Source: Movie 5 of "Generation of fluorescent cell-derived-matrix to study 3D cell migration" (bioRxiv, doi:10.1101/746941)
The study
The authors describe a protocol for making a thin, soft cell-derived matrix (CDM). NIH3T3 fibroblasts are cultured on gelatin-coated coverslips for 8-9 days and then lysed, leaving the matrix they secreted. New cells are plated on this matrix and filmed, with the aim of relating cell behaviour to matrix deformation.

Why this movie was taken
It is one of a set in which different cell types are placed in the CDM; this one is listed as a mouse embryonic fibroblast. It is a single greyscale panel with no colour-coded marker; the imaging mode is not stated for this movie, but it looks like transmitted light, so the textured background should not be read as a fluorescent fibronectin signal. No drug or other treatment is mentioned. The printed clock is in hh:mm and runs from 00:00 to 24:33; with 492 frames this is about one frame every 3 min. Scale bar 25 µm.

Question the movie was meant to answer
How does a mouse embryonic fibroblast behave in this matrix over about a day, in terms of its position, its shape and any change in its surroundings?

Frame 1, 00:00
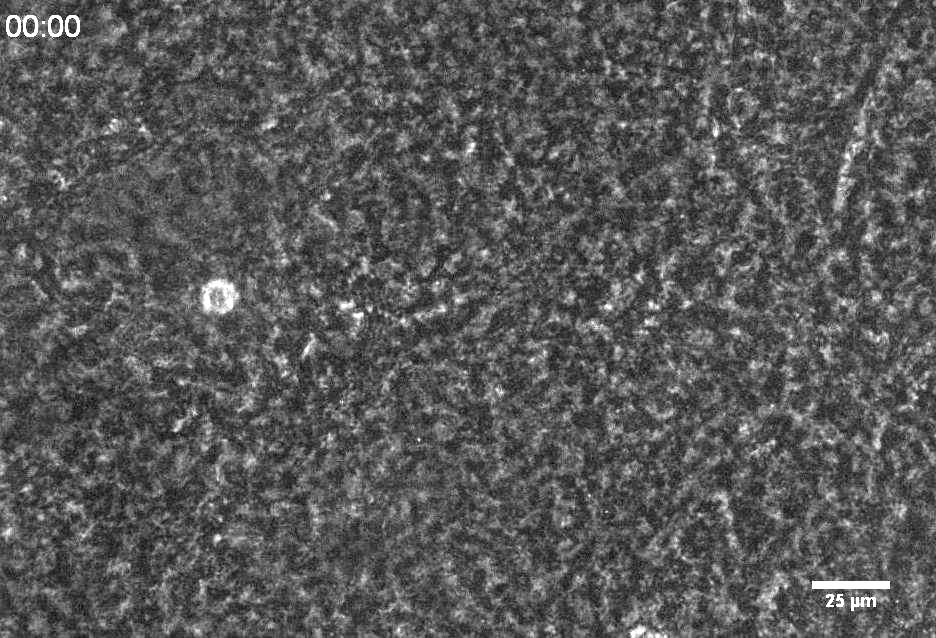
The system is a fibroblast confronting a matrix that other fibroblasts built. NIH3T3 cells secreted and assembled this sheet, which in such preparations is rich in fibronectin with some collagen, and were then lysed. A mouse embryonic fibroblast normally grips such fibres through integrins, which link them via adhesion complexes to actin. Actin polymerisation pushes protrusions outward, while myosin II pulls on the adhesions. Matrices of this kind are soft and elastic, about 50 Pa (PMC9395190), so that pull can displace or align fibres, and the fibres in turn guide the cell. The movie asks how these exchanges play out over a day in position, shape and surroundings.

Two candidates are present at the start. One is a compact, refractile sphere about 11 µm across with no visible protrusion: a recently plated, mitotic or dying cell would all look like this. The other lies beside it, a faint dark lane bordered by a bright strand, along which the mesh texture is smoothed. That may be an already elongated cell within the mesh, though a gap between fibres would look similar. Elsewhere the matrix is a fine, irregular mesh with a few longer strands, some of which could also be cell edges. A single frame cannot show traction, so this serves as the baseline. The contrast is optical, so brightness does not measure fibronectin.

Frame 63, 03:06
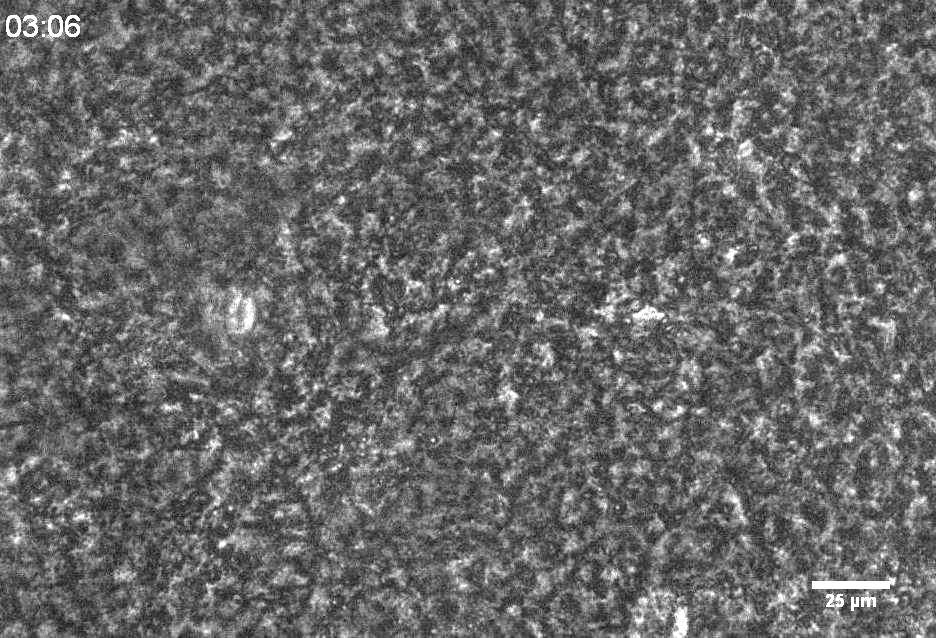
An elongated cell, probably a fibroblast already spread inside the mesh, seems to be at work beside the round body. The lane next to the round body darkens until about 02:00, while a second limb forms beyond its far end between about 01:00 and 02:30, so that together they resemble one thin, bent cell. Both then become fainter. A narrow cell displacing fibres would give such a smooth lane, though a slit in the matrix is not excluded.

The mesh is being drawn in along this axis: fibres on the two sides of the far end of the lane, about 75 µm apart, come roughly 7 µm closer by 03:06. That fits myosin II tension passed to soft fibres through adhesions. Mesh well away from the lane shifts by similar amounts, so other cells probably pull too.

The round body loses its sharp, refractile rim within the first hour and becomes a grainy patch about 15-18 µm across with a banded core. Early spreading could do this, but no lamella appears, and a focus shift or death would look alike. Its displacement of several micrometres is shared by nearby matrix, so it is carried rather than migrating, and fibres do not gather toward it.

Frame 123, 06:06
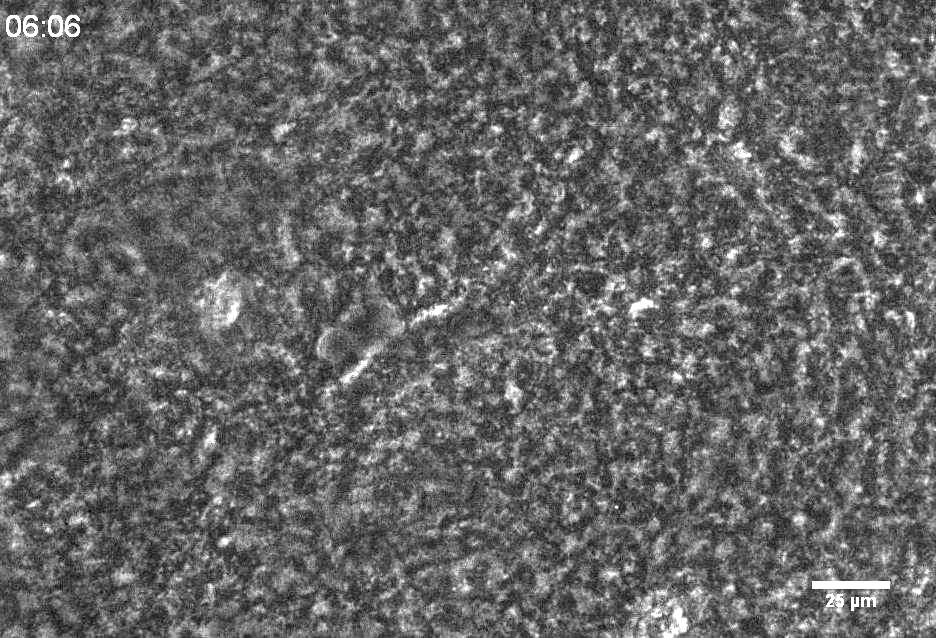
A spindle-shaped cell lying along the oblique lane now stands out as the active fibroblast. From about 05:00 its smooth, dark body widens to roughly 14 µm between two parallel margins, a bright one on the side of the round body and a fainter one opposite. The bright margin runs about 50 µm by 06:06. It may be the cell edge itself or fibres packed against it.

The matrix next to the end of the cell nearest the round body is letting go. Between 04:54 and 06:06 fibres on the two sides of that end move about 7 µm apart, while mesh elsewhere hardly stretches. Loss of adhesions at that end, or falling myosin II tension, would let stretched fibres recoil in this way; pulling from both sides is possible but less simple.

A smooth, lobed patch appears in the opening mesh, first as a triangle against the bright margin and by 06:06 with rounded lobes. It could be a broad protrusion or bleb of the spindle cell, a separate rounded cell in another plane, or a fibre-free gap.

The round body, still grainy and unspread, shifts about 4 µm away together with the mesh around it, so that movement is passive.

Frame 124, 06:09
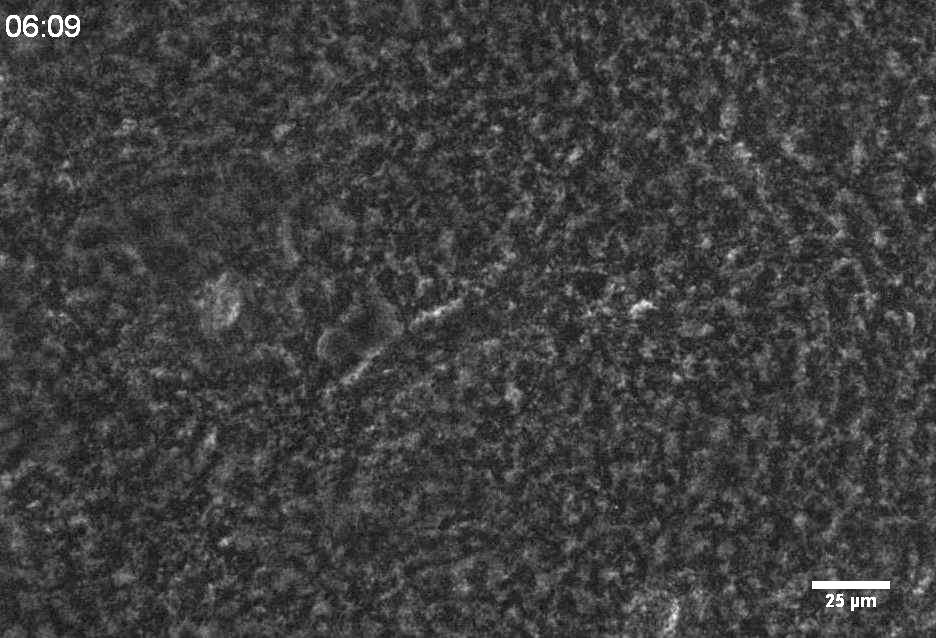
The spindle-shaped cell and its matrix hold essentially the same configuration over these three minutes. The whole field dims together, cells and matrix alike, so this is a change in illumination or exposure, not loss of matrix or thinning of the cell.

Nearby mesh moves by less than half a micrometre, so the earlier recoil has paused or become too slow to resolve at this interval. The bright margin along the cell keeps its place and length, as expected of a settled cell edge or of fibres held against it under steady tension.

The smooth, lobed patch also keeps its outline. Blebs in other cells typically swell and retract within a minute or two, so this persistence counts slightly against a bleb, although two frames three minutes apart could miss a cycle. A stable protrusion, a separate cell or a gap in the mesh all remain possible.

The round body neither spreads nor moves, which leaves its viability unresolved.

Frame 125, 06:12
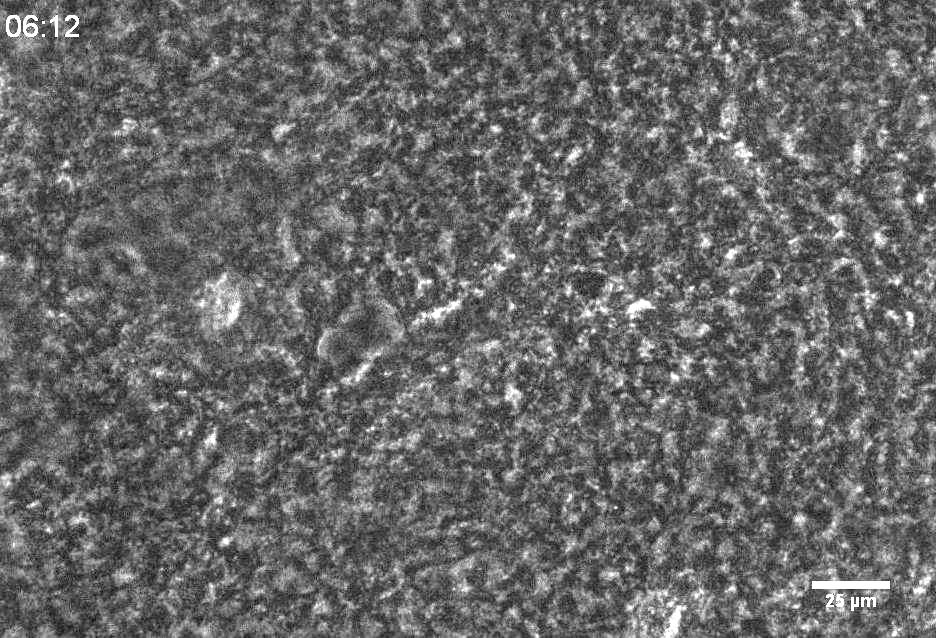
The spindle-shaped cell still holds its shape and grip, with no resolvable advance or retraction; nearby mesh again moves by less than about half a micrometre. Cell, round body and mesh all brighten together, reversing the earlier dimming, so this remains an illumination or exposure change rather than gain of matrix.

The bright margin is broken where the smooth, lobed patch meets it: one segment follows the flank of the patch and the other continues beyond it. Both lie on one line, with a fainter parallel line on the far side, so they are better read as one edge of the spindle cell, or fibres lining it, than as two unrelated strands. Neither segment shifts, consistent with steady tension between adhesions, although a slack cell would look equally still over three minutes.

The lobed patch has kept nearly the same outline through three successive frames, about six minutes. That further weakens the bleb reading. It does not show whether the patch is a stable protrusion, a separate rounded cell or an opening in the mesh.

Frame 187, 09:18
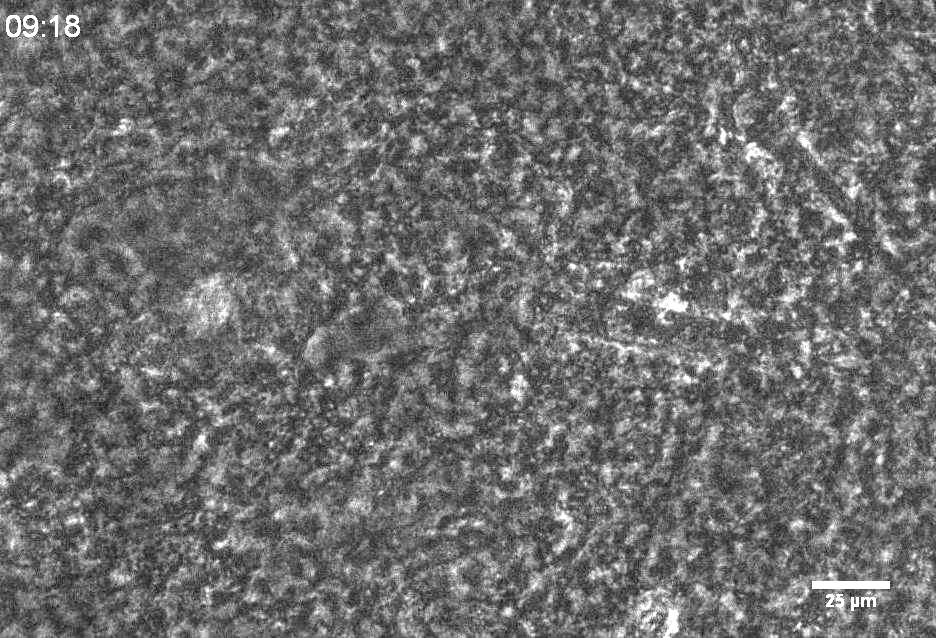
The spindle-shaped cell has probably left the neighbourhood of the lobed patch and is translocating away from the round body. From about 06:40 its margins diverge beyond the patch; by 07:57 they enclose a body farther along, and about 08:15 a slender dark strip reaches ahead of it, as a leading process would. The oblique strand behind, probably its trailing margin, fades after 08:30 and is gone by 09:18. By then a pair of margins lies some 70 µm from where the tail began, roughly 20 µm/h if this is one cell. Actin-driven extension in front with rear release would produce this.

The matrix moves with it. Fibres around the cell, including a bright clump, shift up to about 9 µm in its direction; mesh behind is stretched and mesh ahead compressed. The rear of the cell probably drags elastic fibres forward, although release of an earlier backward pull would contribute.

The lobed patch stays behind. It lengthens and shifts a few micrometres, much as the round body does, so it is probably not the migrating cell. A separate oblique pair of margins appears farther out by 09:18, probably another cell, which may also move the mesh on that side.

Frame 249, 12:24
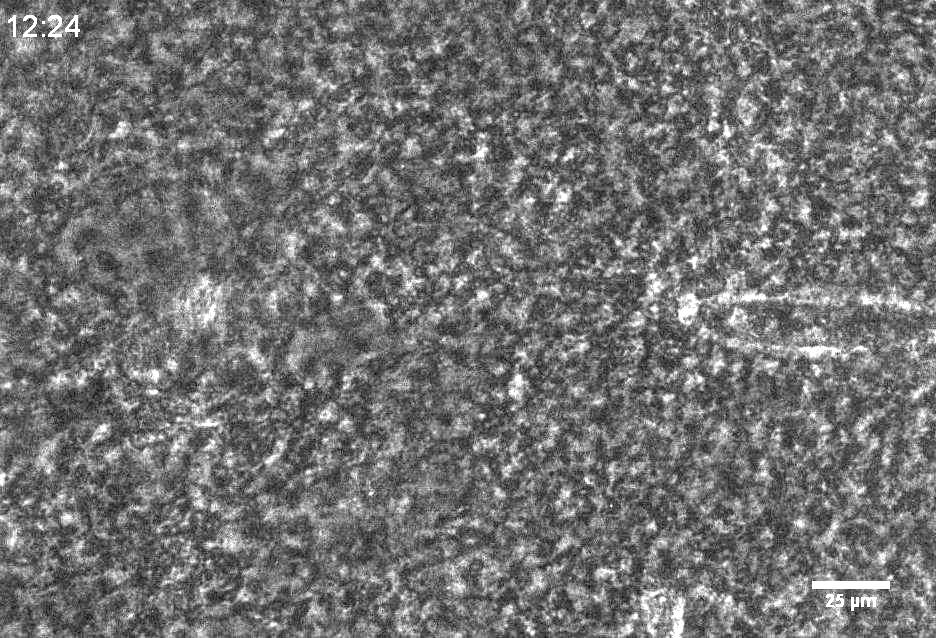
The spindle-shaped cell pulls its rear across the matrix, on the side of the lobed patch away from the round body. Its margins bound a strip about 14 µm wide. The blunt rear end stays near its starting position until 10:21, then withdraws roughly 40 µm in about an hour, reaching a bright clump by about 11:24 and staying there until 12:24. The other end lies outside the field, so how far the whole cell advances is unknown.

The retraction begins with the matrix attached. Between 10:18 and 11:00 fibres beneath the cell, clump included, move about 6 µm in the direction of withdrawal, stretching the mesh behind and compressing it ahead by 7-8 µm. The mesh there then nearly stops while the rear keeps withdrawing. That order suggests myosin II first hauls fibres through adhesions that later slip or release.

A thin pair of lines, probably another cell's process, approaches the lobed patch from 09:48. Bright strands flare beside the patch at 10:21, local mesh is disturbed, and the lines are gone within half an hour. Intermittent strands later appear nearer the round body. The oblique pair of margins farther out shifts and disappears by 12:24. The lobed patch has moved only a few micrometres.

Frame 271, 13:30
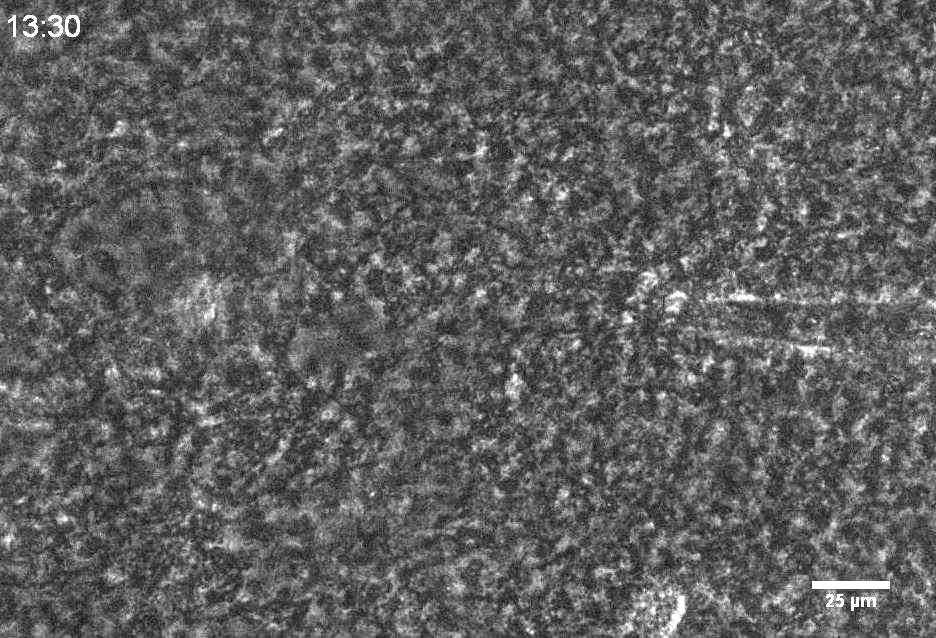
The spindle-shaped cell is probably slackening its hold on the adjoining matrix. At 12:24 its margins closed into a blunt end against the bright clump; by 12:57 a gap has opened there, and by 13:30 the margins are thinner and converge as a wedge. The clump drifts about 4 µm away from the cell and a neighbouring clump moves a little the same way, while more distant matrix barely shifts. Local recoil like this fits elastic fibres relaxing as adhesions detach or myosin II tension falls. It slightly favours the clump having been held under load, although a forward push or unseen attachments could also move it. The cell end itself withdraws little, so the fast retraction has not resumed.

At the lower edge, a refractile body keeps changing outline and ends as an oval with one bright margin. That could be cortical contractility or blebbing in a poorly spread cell; rolling or focus could contribute. The round and lobed bodies remain essentially in place.

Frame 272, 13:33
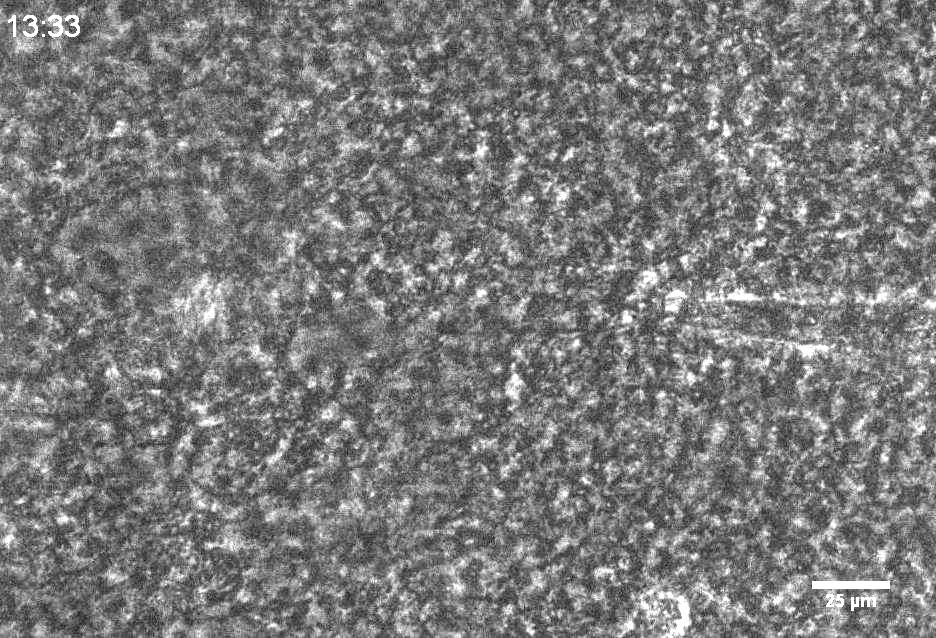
The spindle-shaped cell holds its position over these three minutes, with no further slackening or retraction that I can resolve. Its two margins keep the same converging wedge, and the bright clump beyond its end stays put with the gap neither wider nor closed. The matrix recoil inferred earlier has therefore either finished or become too slow to see here. That would fit remaining adhesions and myosin II tension balancing the fibres' elasticity, although a slack, unloaded matrix would look equally still. The margins look stronger only because the whole field brightens, so this is not fresh fibre alignment.

The refractile body at the lower edge is the one possible exception: its bright margin now curves over the top to form a fuller, rounder ring. Cortical contraction could round it in minutes, but the brightening or a small focus shift could also reveal more of its rim. The round and lobed bodies do not measurably move.

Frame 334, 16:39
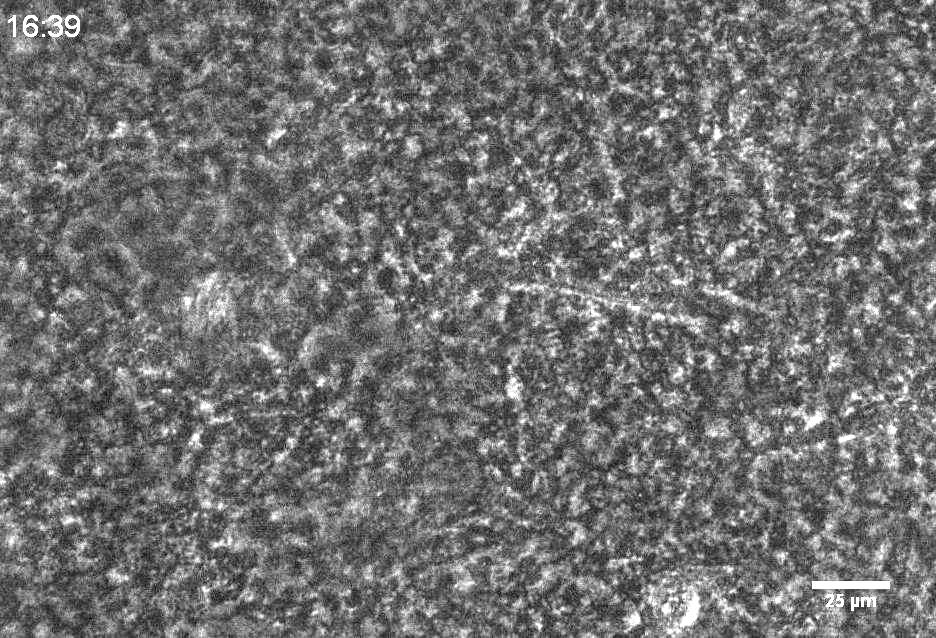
The spindle-shaped cell has apparently reversed polarity and is crawling back toward the lobed patch, dragging matrix with it. By 14:36 its far end has come into the field and closed into a curve, while a thin process reaches past the bright clump. This suggests front protrusion coupled to myosin-driven rear release. The body then barely advances until 15:36, but lies roughly 40 µm farther on by 16:09, with a strand trailing behind. This pause-and-jump suggests that rear adhesions held until tension freed them.

The mesh around the cell moves up to about 12 µm in the same direction over the interval, while mesh ahead near the lobed patch hardly moves. Fibres about 100 µm apart along its path thus end about 11 µm closer. The cell therefore hauls or pushes soft matrix ahead of it, and my slackening reading at 13:30 now looks less likely than an early forward push. The clump is no longer distinct; it lay in the mesh that was carried along.

By 16:39 the body is no longer distinct, leaving a straight line about 60 µm long and a shorter, offset one behind it. These could be a thinned cell's edges or matrix aligned by its passage; focus loss could hide the body.

A second pair of oblique margins extends into view after 15:06, probably another cell's process. The round body and the lobed patch stay essentially in place.

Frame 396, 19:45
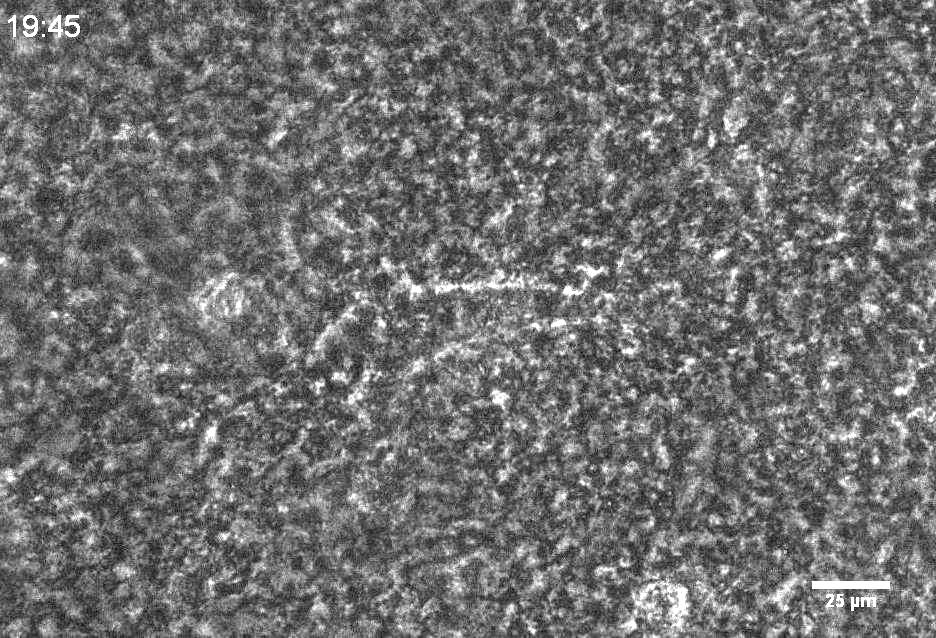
The spindle-shaped cell has probably kept crawling toward the lobed patch and is now broadening there while gathering matrix strongly. By 17:42 a second margin appears alongside the line seen at 16:39, and the pair reaches roughly 35 µm farther forward. The line was therefore more likely one edge of this cell than a track left behind it.

Fibres ahead of the front, around the round body, move back toward the cell while fibres along its body move forward. Mesh patches initially about 100 µm apart across its front end come roughly 18 µm closer by 19:45, far more than mesh at the edges of the field. Opposed pulls at front and body are what myosin II tension between adhesions should produce, and in such matrices cells form myosin-driven contraction centres (PMC9395190). About 17:45-18:10 the mesh springs partly back, by about 5 µm, then contracts again, so the tension comes in bouts.

After about 18:12 the advance slows. The margins spread to about 25 µm apart near the lobed patch and narrow to about 10 µm behind, as expected of actin-driven spreading in front. From 19:15 one margin sharpens and shifts inward, probably as matrix is gathered along it, although focus could contribute.

The lobed patch loses its smooth outline, leaving a short oblique edge, perhaps because the cell overlaps it. The second cell's oblique margins disappear after 17:42. The round body remains unspread.

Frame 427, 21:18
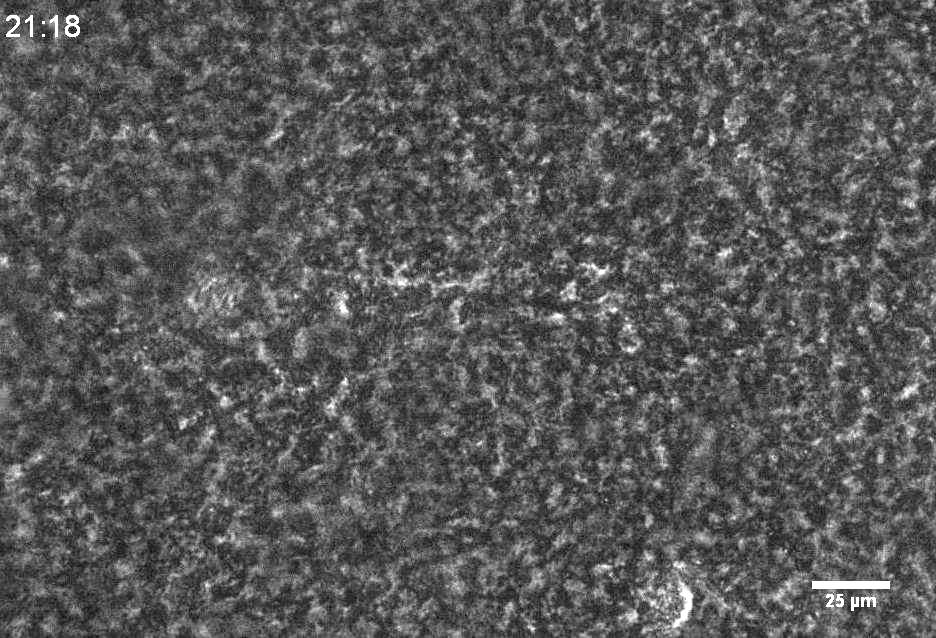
The spindle-shaped cell probably makes one more thrust toward the round body, then pulls its front back and loses its distinct outline, shifting its matrix as it does so. By 20:00 one margin curves around into a blunt front. It incorporates the short oblique edge I assigned to the lobed patch at 19:45, which was therefore more likely this cell's own leading edge.

By 20:15 the front has advanced roughly 15 µm, to within about 10 µm of the round body, and narrowed to about 14 µm. Mesh near the front moves forward with it while mesh behind slides back, so fibres along the cell separate by about 6 µm: grip toward the rear is probably loosening. By 20:30 the front has withdrawn by a similar distance, suggesting weak adhesion or repulsion on contact, although no contact is resolved.

After about 20:40 mesh around the round body moves toward the cell and mesh beneath the cell moves toward the round body, closing about 7 µm of matrix. Both margins fade largely in place over the same period, leaving a faint strand about 30 µm long. Renewed contraction argues against simple loss of tension; flattening, deeper embedding or focus could hide the outline. The round body stays unspread. The lower refractile body brightens into a one-sided crescent, through rounding, blebbing or tilting.

